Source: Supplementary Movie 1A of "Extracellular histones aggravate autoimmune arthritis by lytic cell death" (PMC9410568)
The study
The authors ask what extracellular histones do in autoimmune arthritis, using patient synovial fluid, a mouse arthritis model, and cultured synoviocytes and macrophages.

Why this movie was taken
It follows live cells after addition of histones (100 µg/mL) in serum-free medium. The cells are most likely MH7A, a human synovial fibroblast line; the companion movie (1B) shows THP-1 macrophages. The file carries no label, so the cell type is inferred from file order and cell appearance. Single panel: fluorescence over a grey transmitted-light image. Blue is Hoechst, which stains the DNA of all cells. Green is SYTOX Green, a DNA dye that cannot cross an intact plasma membrane; overlap with Hoechst can look cyan. The legend says images every 3 min for 1.5 h; the file has 91 frames, more than that interval would give, so the time per frame is unsure (about 1 min if the file spans 1.5 h). No clock or scale bar is visible.

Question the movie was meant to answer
Does the plasma membrane integrity or appearance of these cells change after histones are added, and if so when and in which cells?

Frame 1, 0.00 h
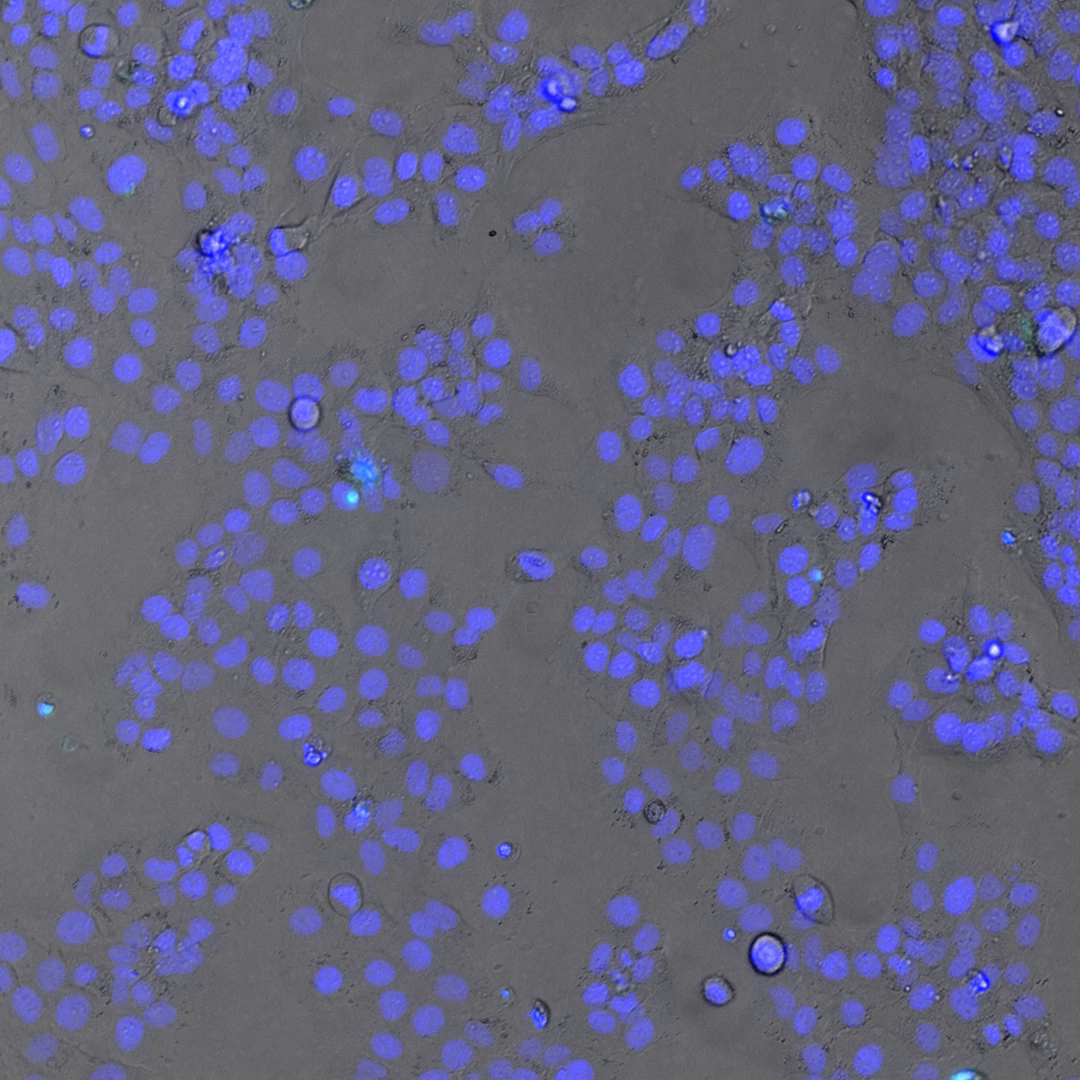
These are adherent cells, most likely MH7A synovial fibroblasts, which in the joint lining secrete matrix and lubricants and drive inflammation in arthritis. Here they form spread, flattened sheets with bare substrate between them, and their oval, evenly stained nuclei show speckles, probably nucleoli or denser chromatin. Each cell depends on a sealed plasma membrane, which holds ion gradients, keeps calcium out and excludes SYTOX Green. Hoechst crosses intact membranes, so it marks every nucleus, while SYTOX reaches DNA only where the membrane has failed.

The experiment adds extracellular histones, which dying cells and neutrophil traps can release. In other cells these strongly basic proteins bind anionic membrane surfaces, can permeabilise the bilayer and let calcium in, and also signal through Toll-like receptors. Serum-free medium removes serum proteins that could bind and neutralise them.

At this first frame nearly all cells still have intact membranes: hundreds of nuclei carry Hoechst without detectable SYTOX. The few SYTOX-positive spots are mostly small, condensed bodies or clumps of debris, probably cells that died earlier in culture. A few rounded, refractile cells exclude SYTOX, and may be dividing or loosely attached. This sets the baseline, although exactly how long histones have been present is unknown.

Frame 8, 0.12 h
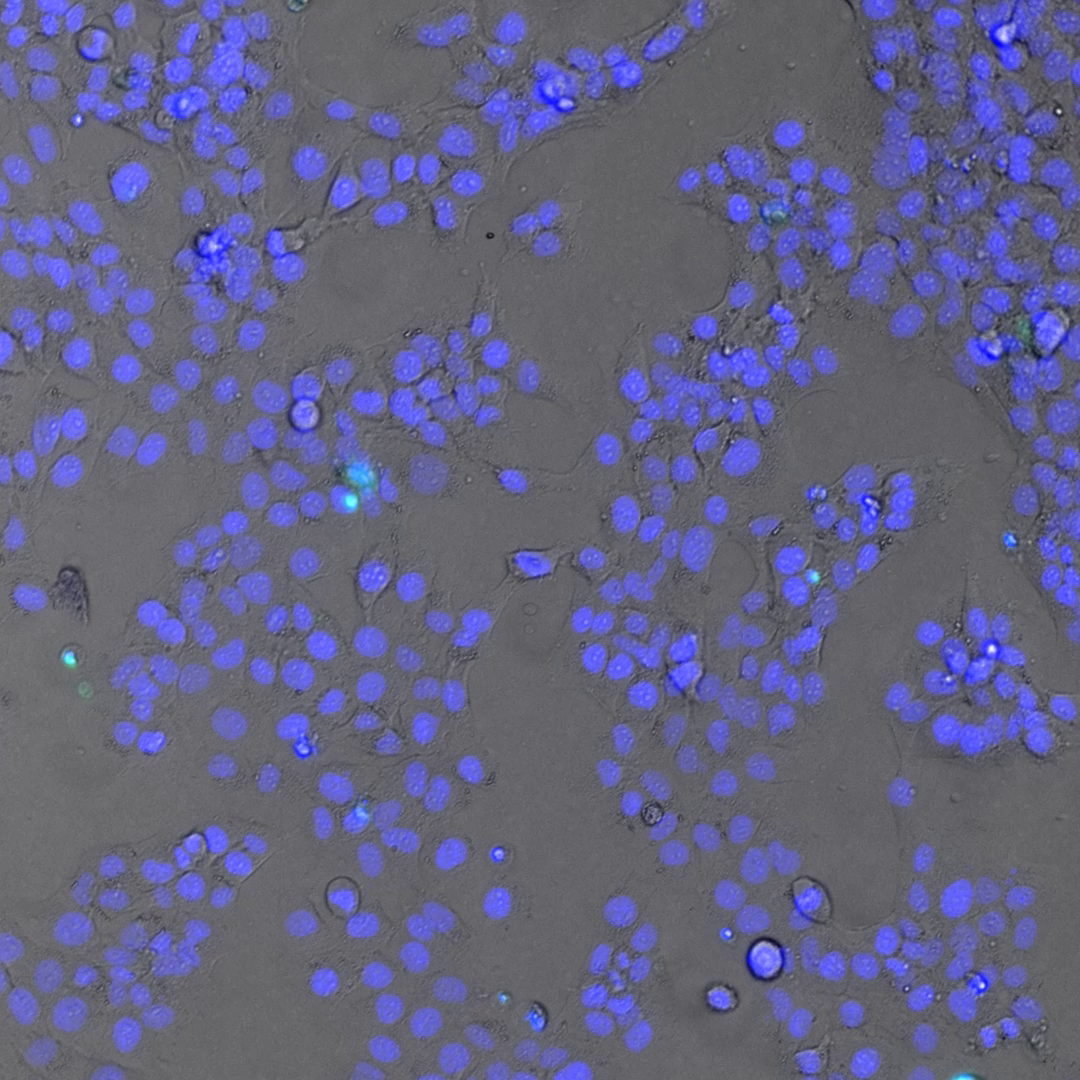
The synoviocytes still hold their plasma membranes closed to SYTOX Green: over roughly seven minutes, if the timing is right, no previously negative attached cell clearly gains a SYTOX-positive nucleus. The signal rises only in the cluster and condensed bodies that were already positive, probably because the dye is still loading onto exposed DNA and competing with Hoechst. One positive body, with its DNA condensed against one side of a thin-walled sphere, drifts across bare substrate, so it is a detached dead cell or fragment.

A dark granular clump settles abruptly on bare substrate beside an isolated cell at about 0.12 h. It carries no evident Hoechst or SYTOX, so it contains little accessible DNA; it may be aggregated histone or other protein, though DNA-poor debris is equally possible. The cell beside it stays sealed.

Cell edges and tapered processes gradually stand out, but nuclear texture changes in step across the whole field while nuclei stay in place, so slow focus drift explains this better than contraction. Any histone effect so far stops short of a membrane failure that SYTOX can detect.

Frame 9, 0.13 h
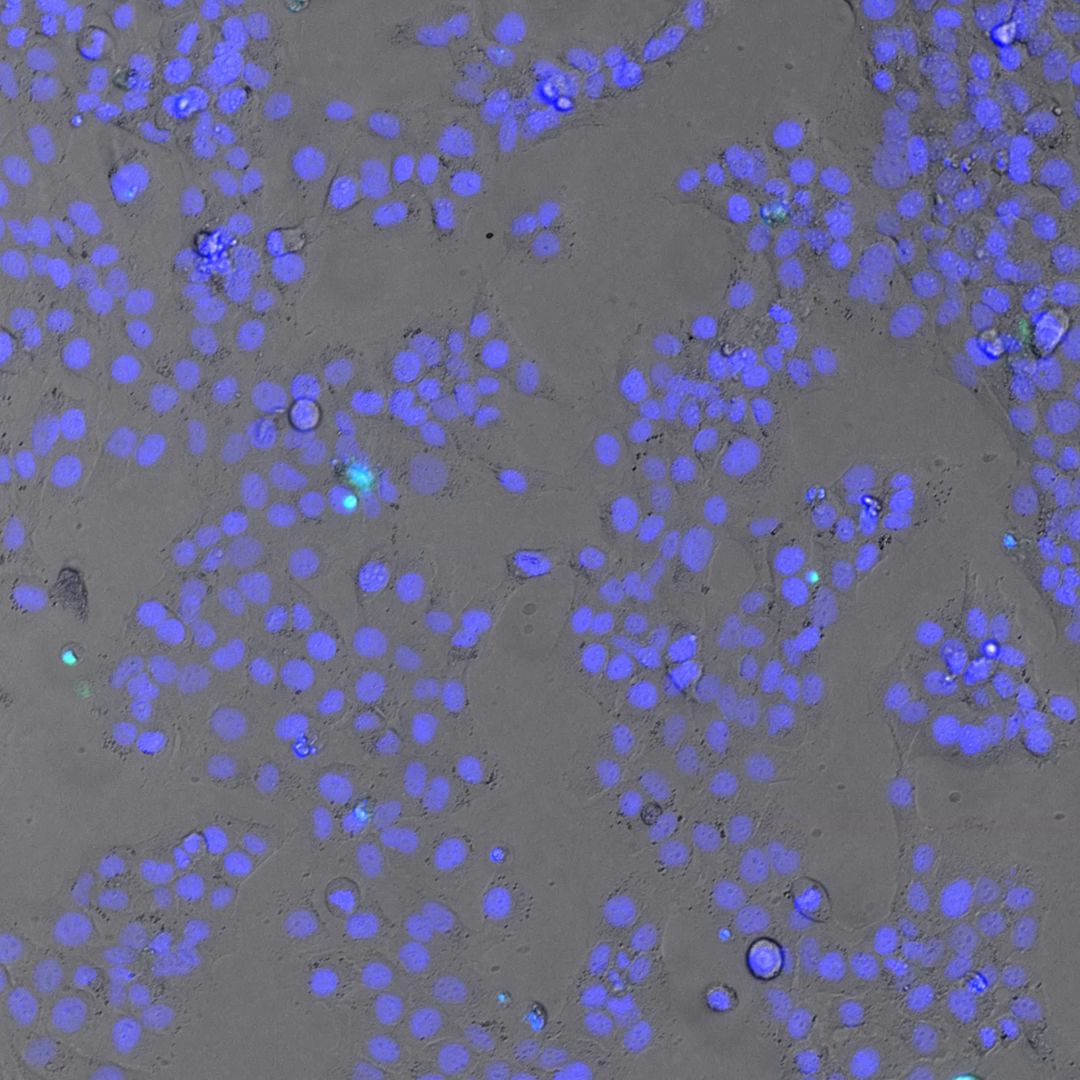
The synoviocytes remain sealed: no previously negative attached cell gains a SYTOX-positive nucleus, and the positive bodies are the same ones as before. In about a minute, the nuclei hold their places and the sheets keep their outlines.

The abrupt change in appearance is mainly a focus shift, because refractile structures flip contrast across the whole field at once. Spots inside the nuclei turn from bright to dark, which favours nucleoli, dense RNA-protein bodies seen in transmitted light, over Hoechst-rich chromatin. Dark granules now stand out in the cytoplasm around many nuclei and toward cell margins. They are probably lipid droplets, lysosomes or other vesicles that were already there, although histone aggregates on the cell surface cannot be excluded.

Cell edges and processes fade at the same moment, as a focus shift would produce. Histones have therefore caused no clear change in cell shape or membrane integrity yet.

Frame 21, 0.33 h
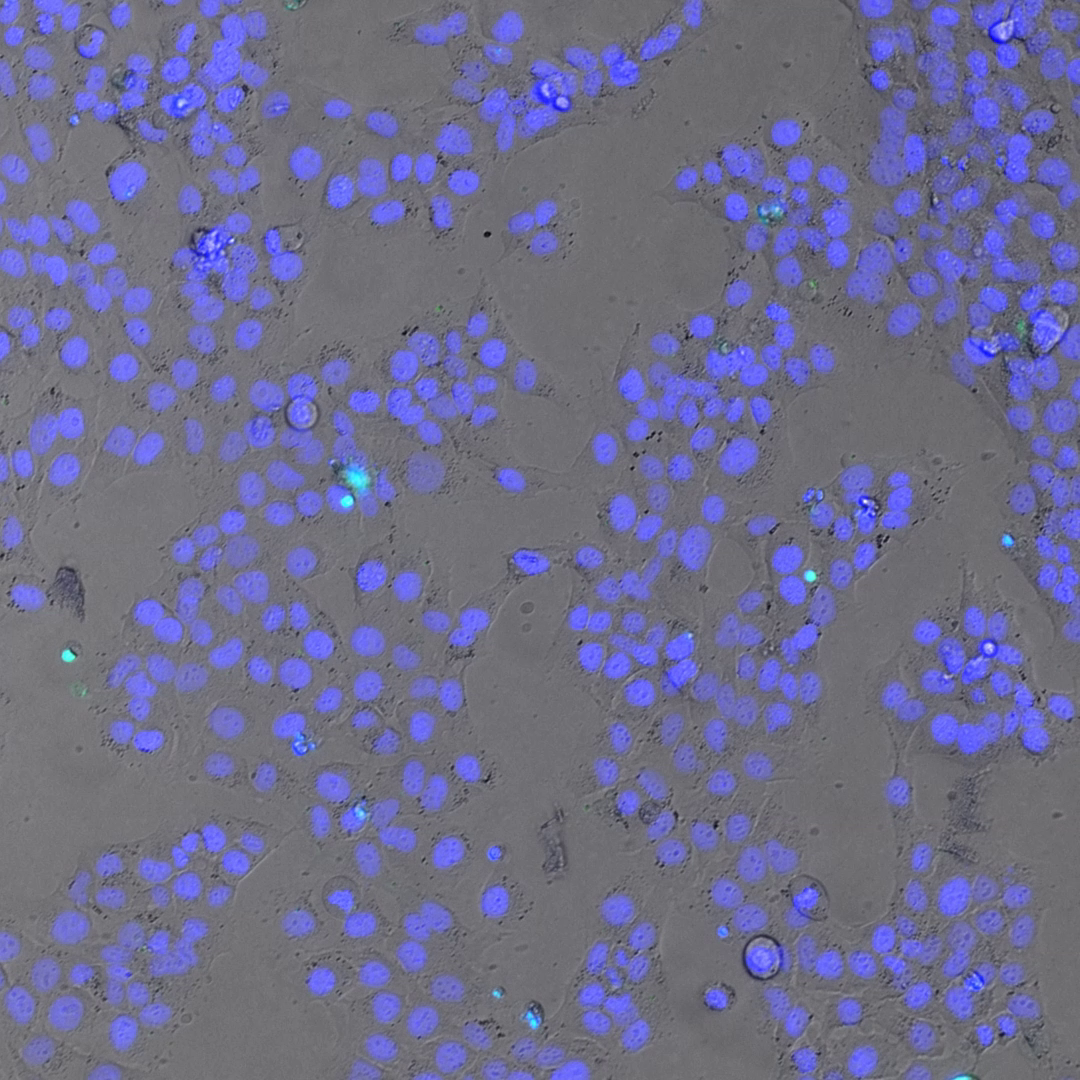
The synoviocytes keep excluding SYTOX Green through about twenty minutes, but a few sealed cells now begin to bleb. In a small group beside bare substrate, a cell with a large oval nucleus puts out a tiny bud at its edge at about 0.17 h. By 0.33 h the bud has swollen into a thin-walled bulge about half as wide as the nucleus, which still carries only Hoechst. Smaller round bulges appear at the edge of the isolated trio and beside a nucleus in a lower sheet. The membrane has probably lifted off the actin cortex here and filled with fluid before any pore lets detectable dye reach the DNA. In endothelial cells, histones also make only a subset of cells bleb and ruffle (PMC12338662). Other cells stay spread, with nuclei in place.

New SYTOX signal is faint and confined mainly to small bodies among the cells, much smaller than intact nuclei, so probably dead-cell fragments slowly taking up dye.

Two more DNA-poor dark clumps settle on bare substrate, at about 0.23 and 0.33 h, each passing through the medium as a blur just before it lands, like the clump that arrived at 0.12 h.

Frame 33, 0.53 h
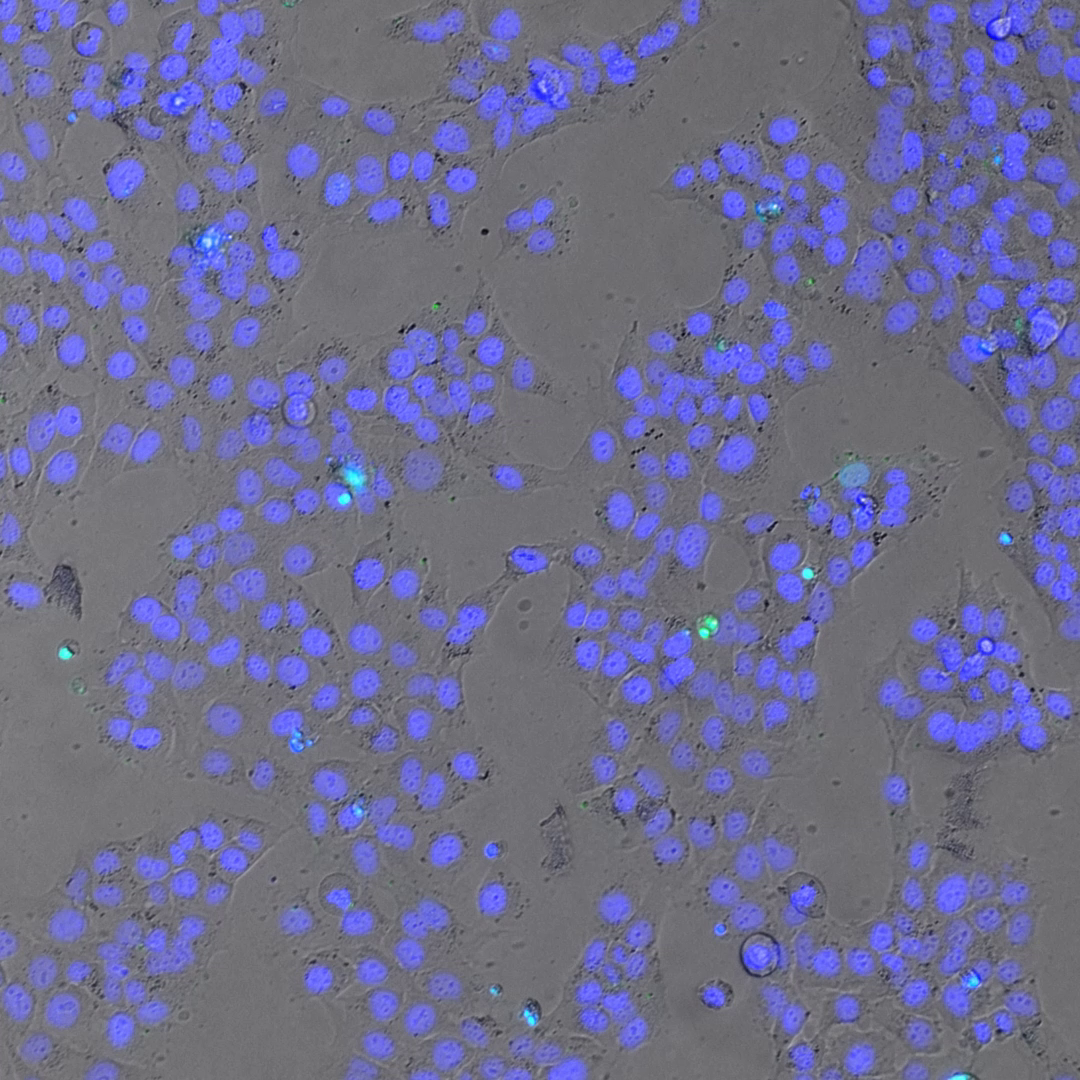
The first attached synoviocytes now lose their plasma membrane barrier. The cell that was already blebbing leads: its large oval nucleus, which carried only Hoechst, begins admitting SYTOX around 0.43-0.47 h, some 15 minutes after its bud appeared, and brightens as the bulge widens. The nucleus stays in place without shrinking or fragmenting, which favours lytic, necrosis-like permeabilisation over late apoptosis. Its gradual loading suggests a limited leak that the cell fails to reseal, perhaps from histone insertion.

The nucleus of an elongated cell in the upper sheet pales toward SYTOX more slowly over the same period, and another at the margin of a separate sheet begins faintly by about 0.53 h. Neighbouring nuclei remain SYTOX-negative, so each failure is local to its cell. Serum withdrawal or chance could also contribute to so few deaths.

A lobed SYTOX-positive body appears abruptly among other nuclei at 0.53 h. With no matching nucleus there before, it is probably a dead-cell fragment that settled from the medium. An existing clump of fragmented DNA also gains SYTOX, consistent with already dying material becoming leaky. Nearly all other synoviocytes stay sealed and spread.

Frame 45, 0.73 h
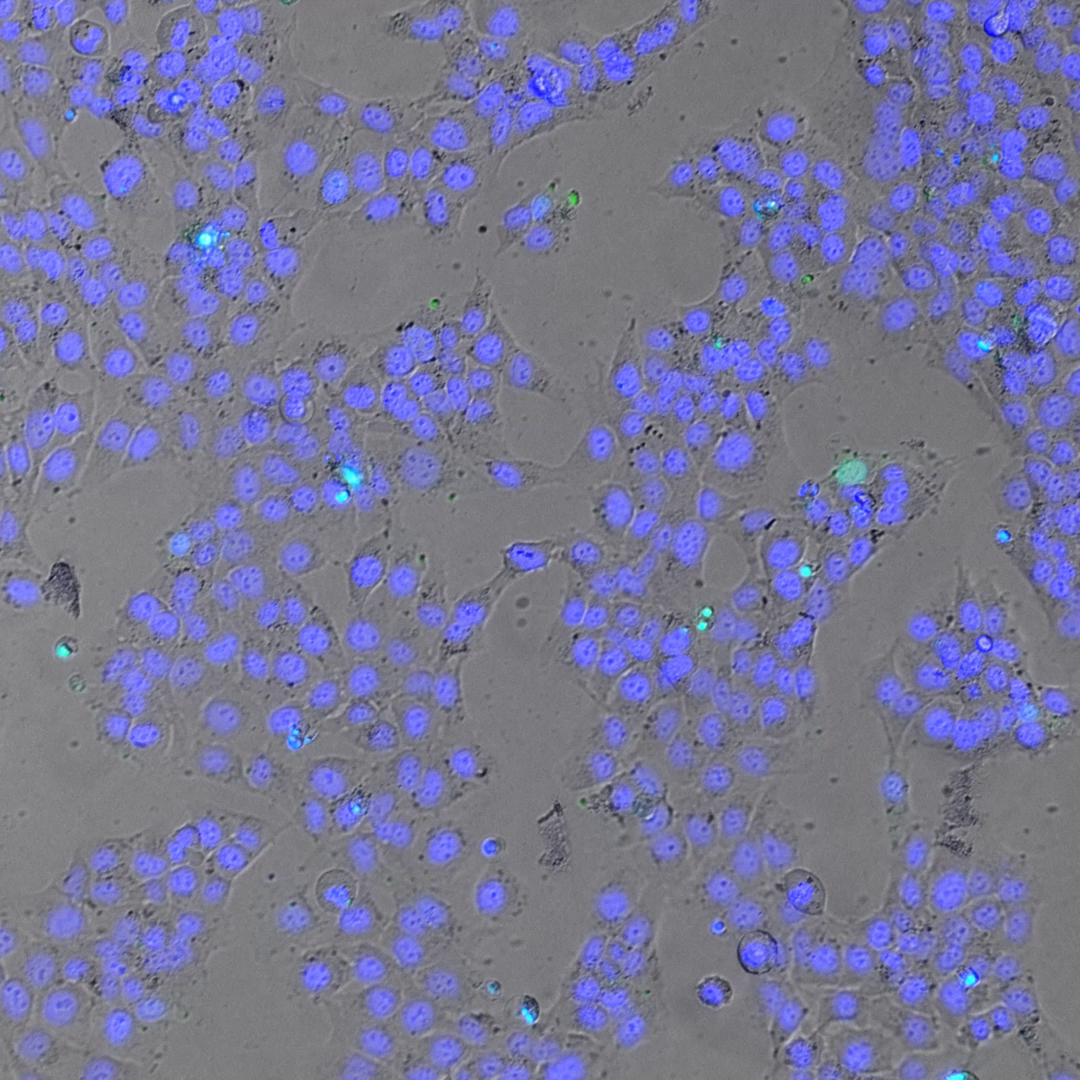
Membrane failure is now spreading to more synoviocytes, in scattered single cells rather than as a front. The elongated cell in the upper sheet and the cell at the sheet margin load further, while new nuclei begin to admit SYTOX: one in the isolated trio from about 0.58-0.62 h, one at the edge of the compact island from about 0.62 h and, faintly, one in the dense upper island. All stay in place and near normal size, and their whole-nucleus signal again fits slow leakage. Their neighbours remain sealed, so cells probably differ in histone binding or membrane repair, although serum withdrawal could contribute.

The first permeabilised nucleus keeps loading SYTOX as its Hoechst signal fades, probably because SYTOX displaces or quenches Hoechst on the same DNA. Its bleb swells to about the width of the nucleus by 0.70 h, so fluid kept entering after dye could. The leaking trio cell also had a bulge at its edge beforehand. That bulge gains strong SYTOX without Hoechst from about 0.57 h, so it is more likely a bleb or fragment holding RNA-rich cytoplasm than condensed DNA. A dark granular deposit lands on the trio only at about 0.60 h, too late to explain the bulge.

The lobed body resolves into two compact SYTOX-positive spheres, supporting a dead-cell fragment. Most synoviocytes remain spread and SYTOX-negative.

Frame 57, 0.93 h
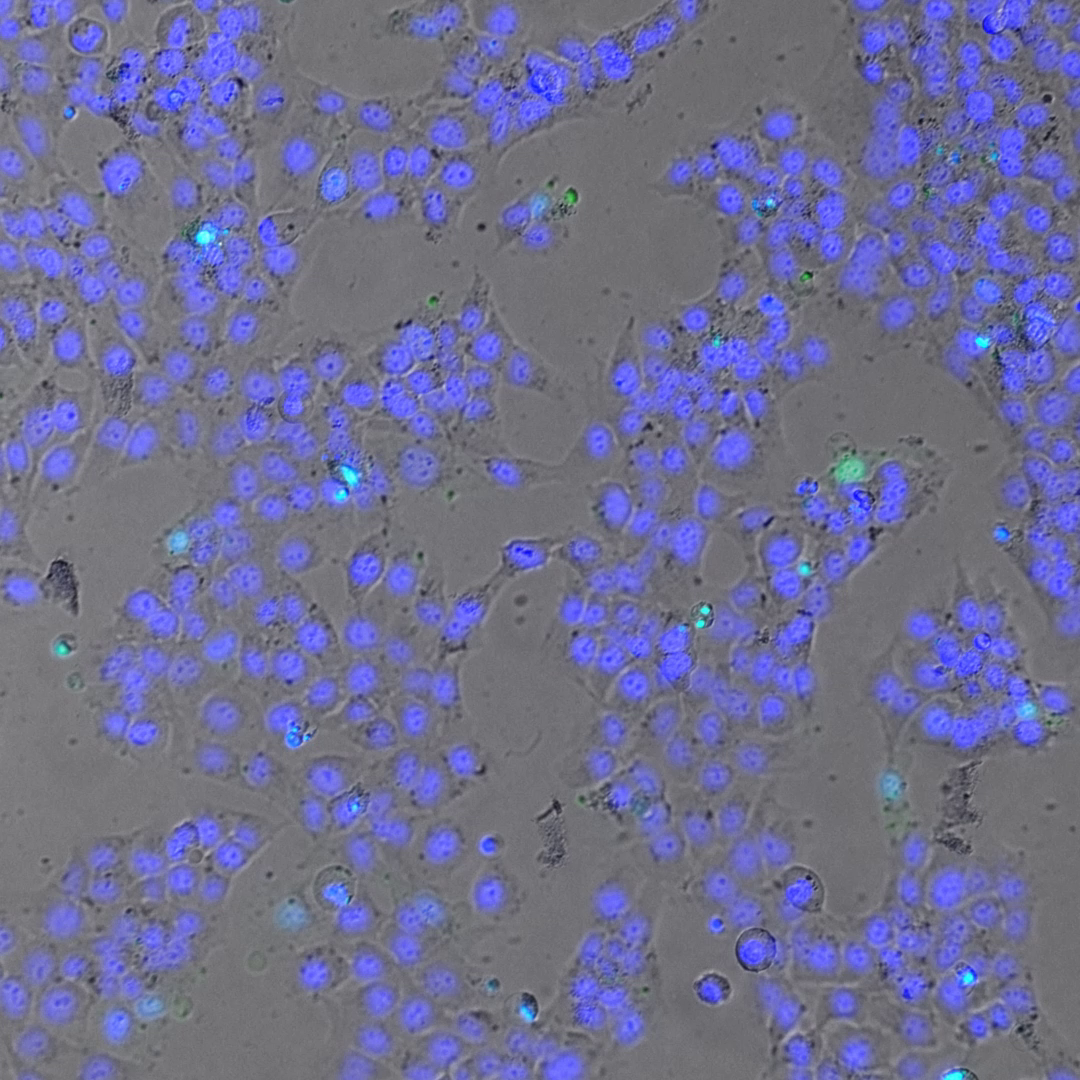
Plasma membrane failure is gaining pace among the synoviocytes, still in scattered single cells. Nuclei that had begun to leak load more SYTOX, and about six more attached nuclei join them. The first is in the narrow bridge between two islands, admitting dye from about 0.73 h; the others become clear around 0.83-0.93 h, mostly in the sparse sheets farther down the field. All stay in place as whole, pale nuclei without fragmenting, again favouring lytic death.

A rounded cell in the lower sheets, whose irregular chromatin may be a mitotic figure, also begins to admit dye. The thin outline around it has been its own cell margin since the start.

The first permeabilised cell keeps its thin-walled, SYTOX-negative bleb at about the width of the nucleus, so swelling has slowed. In a lower sheet, the small bulge seen beside one nucleus since about 0.17 h enlarges after that nucleus begins to leak, from about 0.70 h. In both cells blebbing came before detectable dye entry, which suggests that the membrane detached from a weakened cortex first and that lost ion balance then inflated the bulge.

Most cells still exclude SYTOX. Without an untreated control here, serum withdrawal remains a possible contributor.

